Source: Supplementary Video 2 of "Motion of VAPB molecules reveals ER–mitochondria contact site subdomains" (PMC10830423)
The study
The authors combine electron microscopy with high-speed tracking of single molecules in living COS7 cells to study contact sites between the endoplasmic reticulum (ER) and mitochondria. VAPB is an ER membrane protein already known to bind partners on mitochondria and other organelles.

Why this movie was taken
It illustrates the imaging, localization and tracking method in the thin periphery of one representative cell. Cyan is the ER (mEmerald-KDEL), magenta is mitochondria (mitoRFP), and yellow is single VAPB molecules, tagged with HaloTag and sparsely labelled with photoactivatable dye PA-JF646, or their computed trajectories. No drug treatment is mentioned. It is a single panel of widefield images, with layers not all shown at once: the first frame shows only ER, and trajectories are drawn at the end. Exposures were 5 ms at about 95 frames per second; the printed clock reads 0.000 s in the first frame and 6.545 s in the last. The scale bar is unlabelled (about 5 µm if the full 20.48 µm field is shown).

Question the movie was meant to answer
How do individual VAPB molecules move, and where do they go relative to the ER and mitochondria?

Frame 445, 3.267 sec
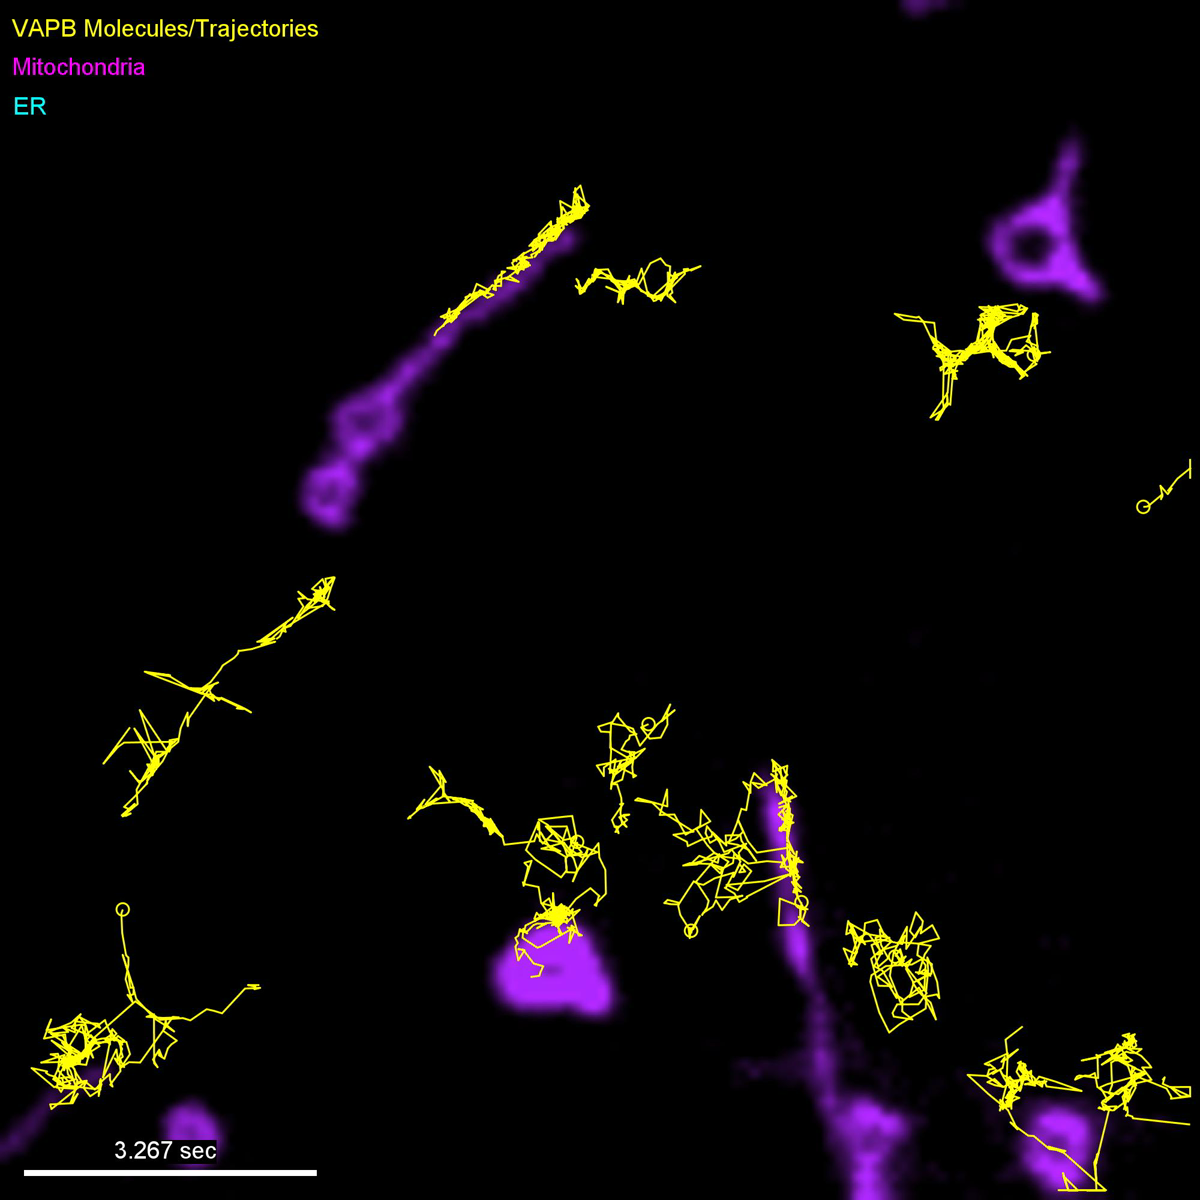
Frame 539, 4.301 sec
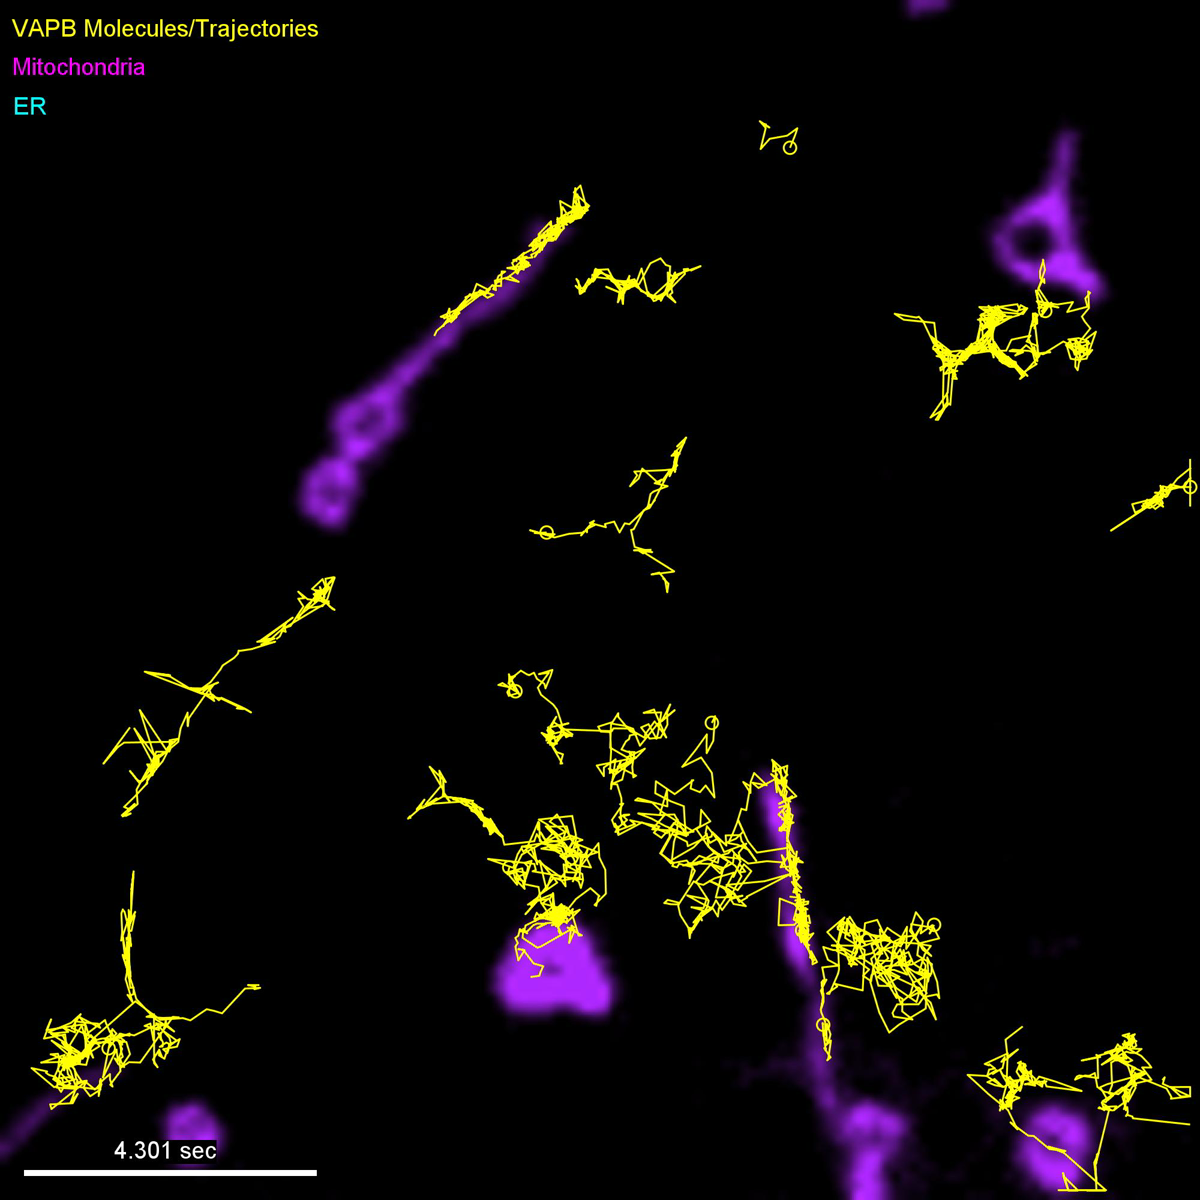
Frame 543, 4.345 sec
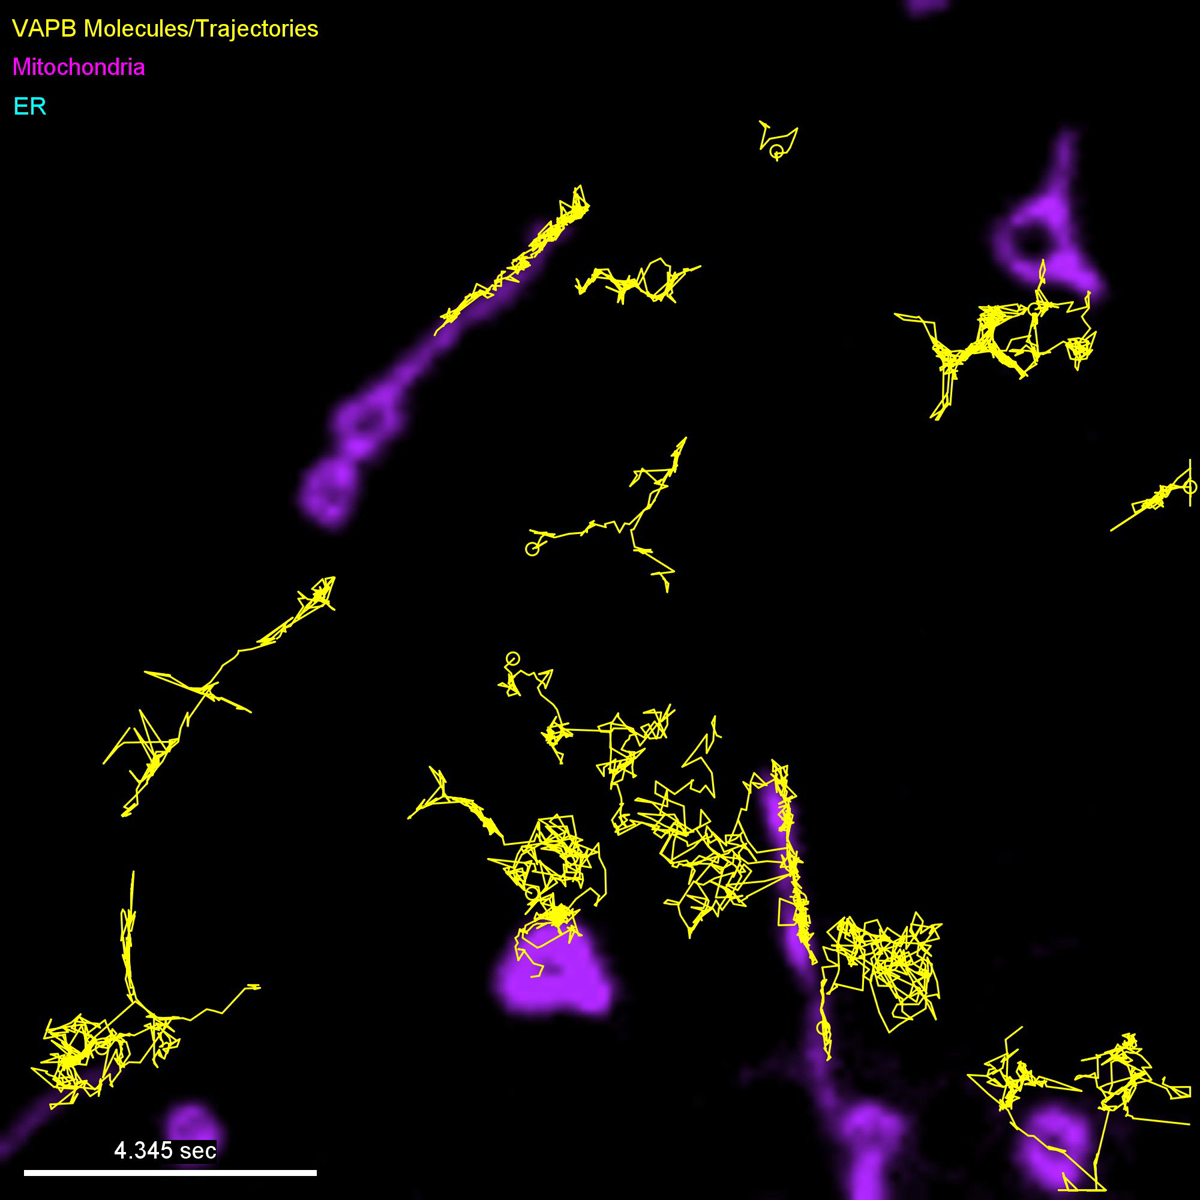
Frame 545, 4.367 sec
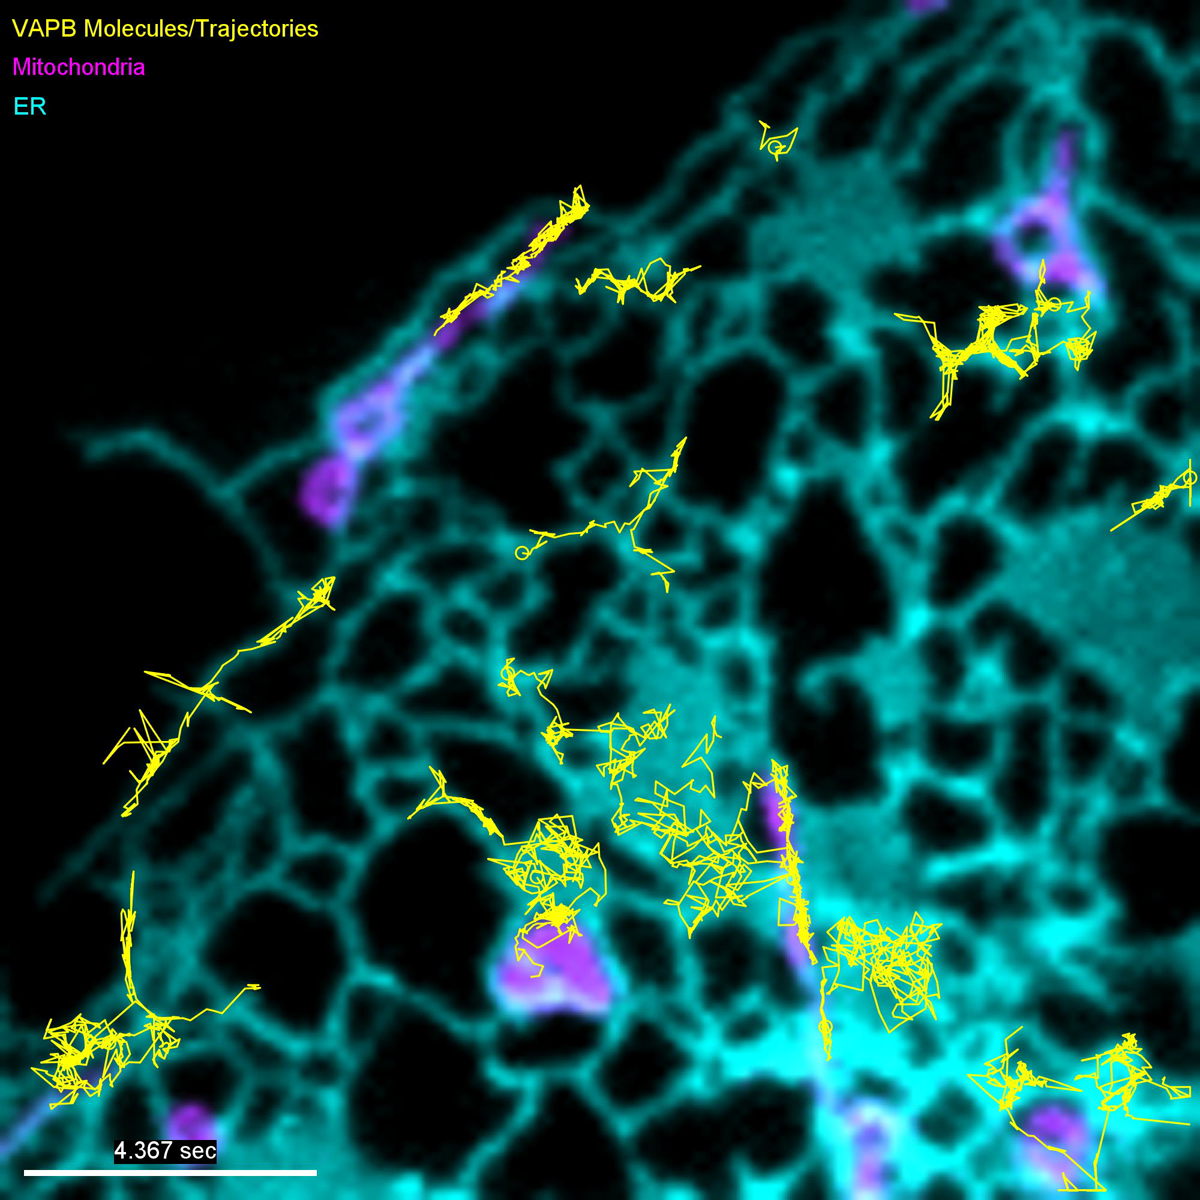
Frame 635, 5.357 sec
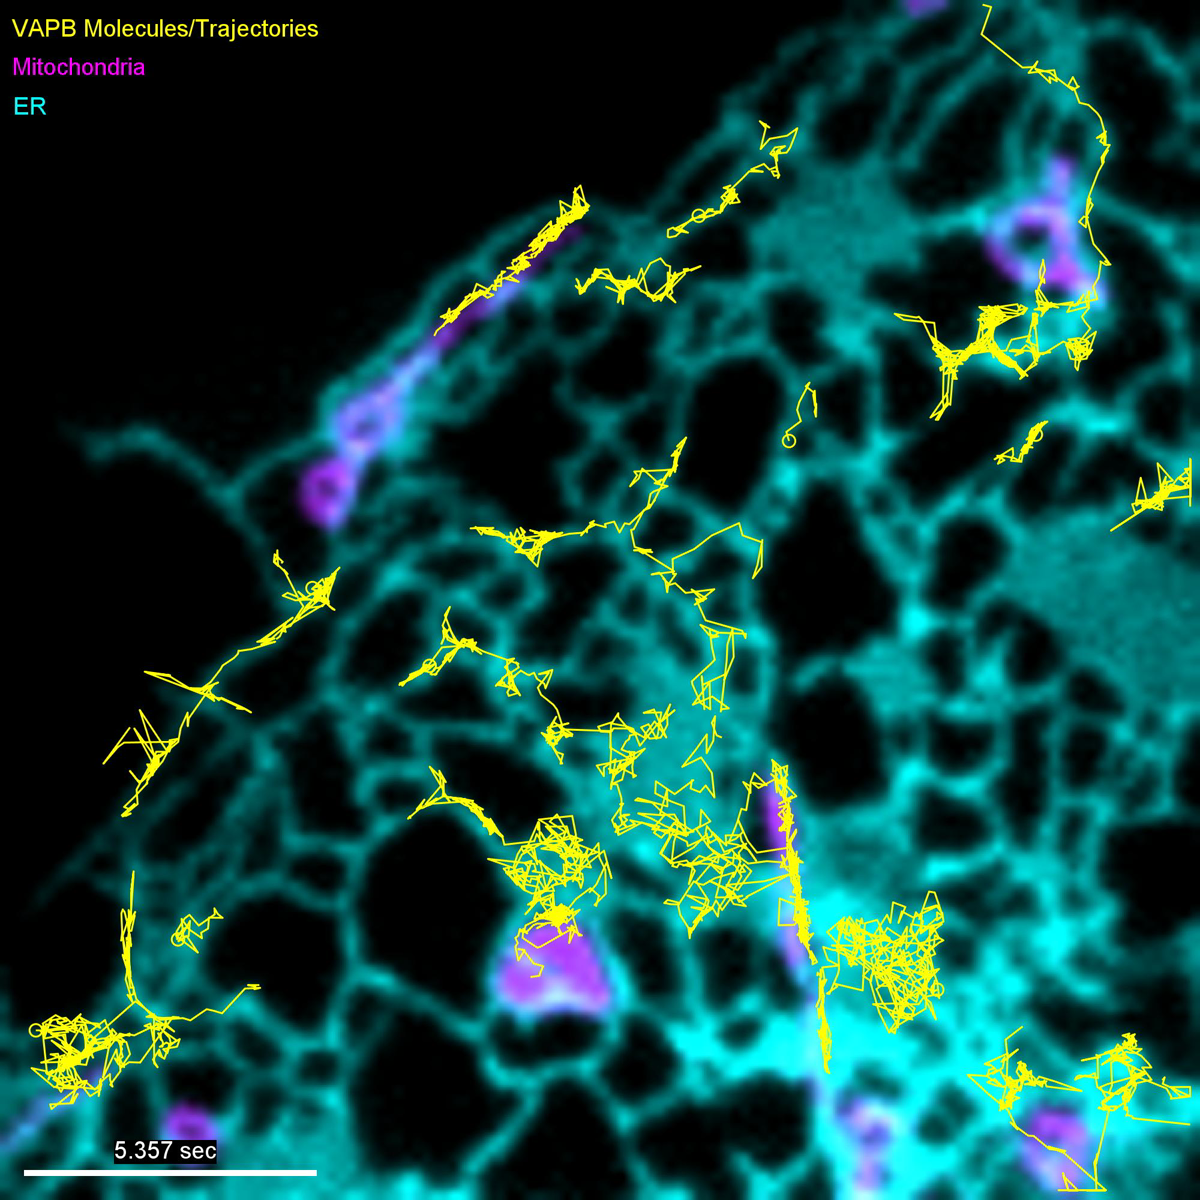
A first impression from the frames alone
VAPB motion changes from area-filling to line-like as a molecule reaches a mitochondrion inside dense ER. Seen: at about 3.75-3.97 s a marker at the edge of the area-filling trail is linked onto the thin mitochondrion. The path then shuttles up and down a narrow line along the organelle until about 4.9 s. The ER signal on both sides is broad and bright there, so the visible ER gives no obvious tubule to force a line, and the neighbouring trail in similar ER fills an area. Known: VAPB binds mitochondrial partners such as PTPIP51. Inference: the mitochondrion, or a contact zone stretched along it, may confine VAPB sideways while leaving it mobile lengthwise. This argues for a mobile contact-bound state better than the flank wall higher up, where a narrow ER strip could explain the line. A hidden tubule in the unresolved dense ER, or a linking error at the crossing, remains possible.

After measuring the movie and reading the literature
Tether protein turns line-like on a mitochondrion
One VAPB molecule left a patch where it wandered in two dimensions and then ran back and forth along a mitochondrion on a very narrow line, still moving fast, which more likely reflects a narrow piece of ER it had entered than a grip by the mitochondrion, though this one event cannot settle it.

VAPB is an ER membrane protein that can hold the ER to mitochondria. The first reader saw a molecule change from wandering over an area to running along a line where it met a thin mitochondrion in dense ER, and suggested that the mitochondrion or a long contact confines it sideways.

The change is seen, once. Between frames 499 and 505 the path leaves the patch by short joined segments, then shuttles along the mitochondrion until frame 593. In about 0.97 s it covers 1.67 µm lengthwise but only 43 nm SD sideways. Patch windows never fall below 162 nm sideways and line windows never exceed 41 nm. A second, unlinked marker starts in the patch in the frame when the first reaches the mitochondrion, so an identity swap cannot be fully excluded without the raw spots.

The cause is not seen. The deciding tests, an inert ER protein on this stretch and EM of it, do not exist here. What can be measured leans to ER shape. The molecule keeps diffusing at 1.08 µm2/s (0.68-1.54), with no slowing up to 176 ms. The paper plots contact-site values near zero and free-tubule values near 1.4. The run is longer than any contact size it plots, even with the mitochondrial partner overexpressed. Simulation shows that the width fits a tube of 60 nm radius or less, or a strip up to about 200 nm, but not a plate of 300 nm or more, such as the EM example.

Some results go the other way. The line is slower than the patch and just below the means of all five straight tracks off mitochondria; straight tracks on mitochondria are somewhat slower as a group (7 against 5 tracks, p=0.03, an unplanned test in one cell). Brief binding may therefore contribute. No tubule is resolved: the ER signal dips along the line and is saturated lower down. That dip also weakens the reader's premise that the ER is uniform here, since it shows structure under the line.

I therefore put ER geometry with mostly free diffusion at about 65%, a mobile contact-bound state at about 17%, and an unbound flat ribbon at about 13%. The source already shows line-like tubule motion, two-dimensional motion in sheets and free VAPB passing contacts. All its figures were viewed; this crossing was not found described. It is one clear example of a known kind, in one molecule, and supports no claim about VAPB at mitochondria in general.

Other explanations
1. Mobile VAPB repeatedly and briefly bound in a long narrow contact zone (first reader): about 17%. For: on the mitochondrial axis; mild slowing above. Against: far from the contact-site median, among a few outliers; 1.67 µm exceeds every contact size plotted (about 1.2 µm at most; control major axes below 0.5 µm and up to about 1 µm with PTPIP51 overexpressed); the EM example is a wide flattened plate, and strips of 300 nm or more are excluded by width. A contact up to 200 nm wide is not excluded.
2. Narrow flattened ER ribbon on the mitochondrion, VAPB unbound: about 13%. Fits the ER dip; width cannot separate it from a tubule.
3. False join of two molecules at f503-505 creating the apparent switch: about 5%. A marker does start in the patch at f505; but segments are short and continuous and the authors curated links by hand. The line itself would remain.
4. Drift, focus or display artefact: below 1%; area and line trails coexist in the same frames.

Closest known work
Nearest: PMC10830423 (source, opened). Same: two-dimensional, line-like and bound VAPB motion in COS7, the first two tied to ER shape. Differs: does not single out a patch-to-line switch along a mitochondrion in dense ER. What is left as new is one described example.
PMC5705721 (opened, passages): ER tubule outer radius 44.1 nm in MRC5 cells; no VAPB.
PMC10432226 (opened, passages): COS7 ER modelled as one-dimensional edges; membrane proteins spread at about 1.3 µm2/s; no mitochondrial comparison.
PMC10638097 (not opened, search abstract only): elongated ribosome-studded contacts present in HT-1080, not COS-7; morphology, not motion.

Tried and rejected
Covariance-based diffusion estimates were unstable in the patch; plain displacements at several lags were used. Automatic linking merged patch and line, so the line was relinked from f505. Four fixed false ring detections were removed. An ER ridge under the line was sought and not found. An obvious linking jump was sought with new-pixel maps and not found. My first claim that speed on the line equals that in free tubules was softened after the per-track comparison, and my claim that two molecules share one structure was dropped because their lines do not overlap. Off-mitochondrion straight stretches were chosen by shape, not checked one by one against ER tubules.

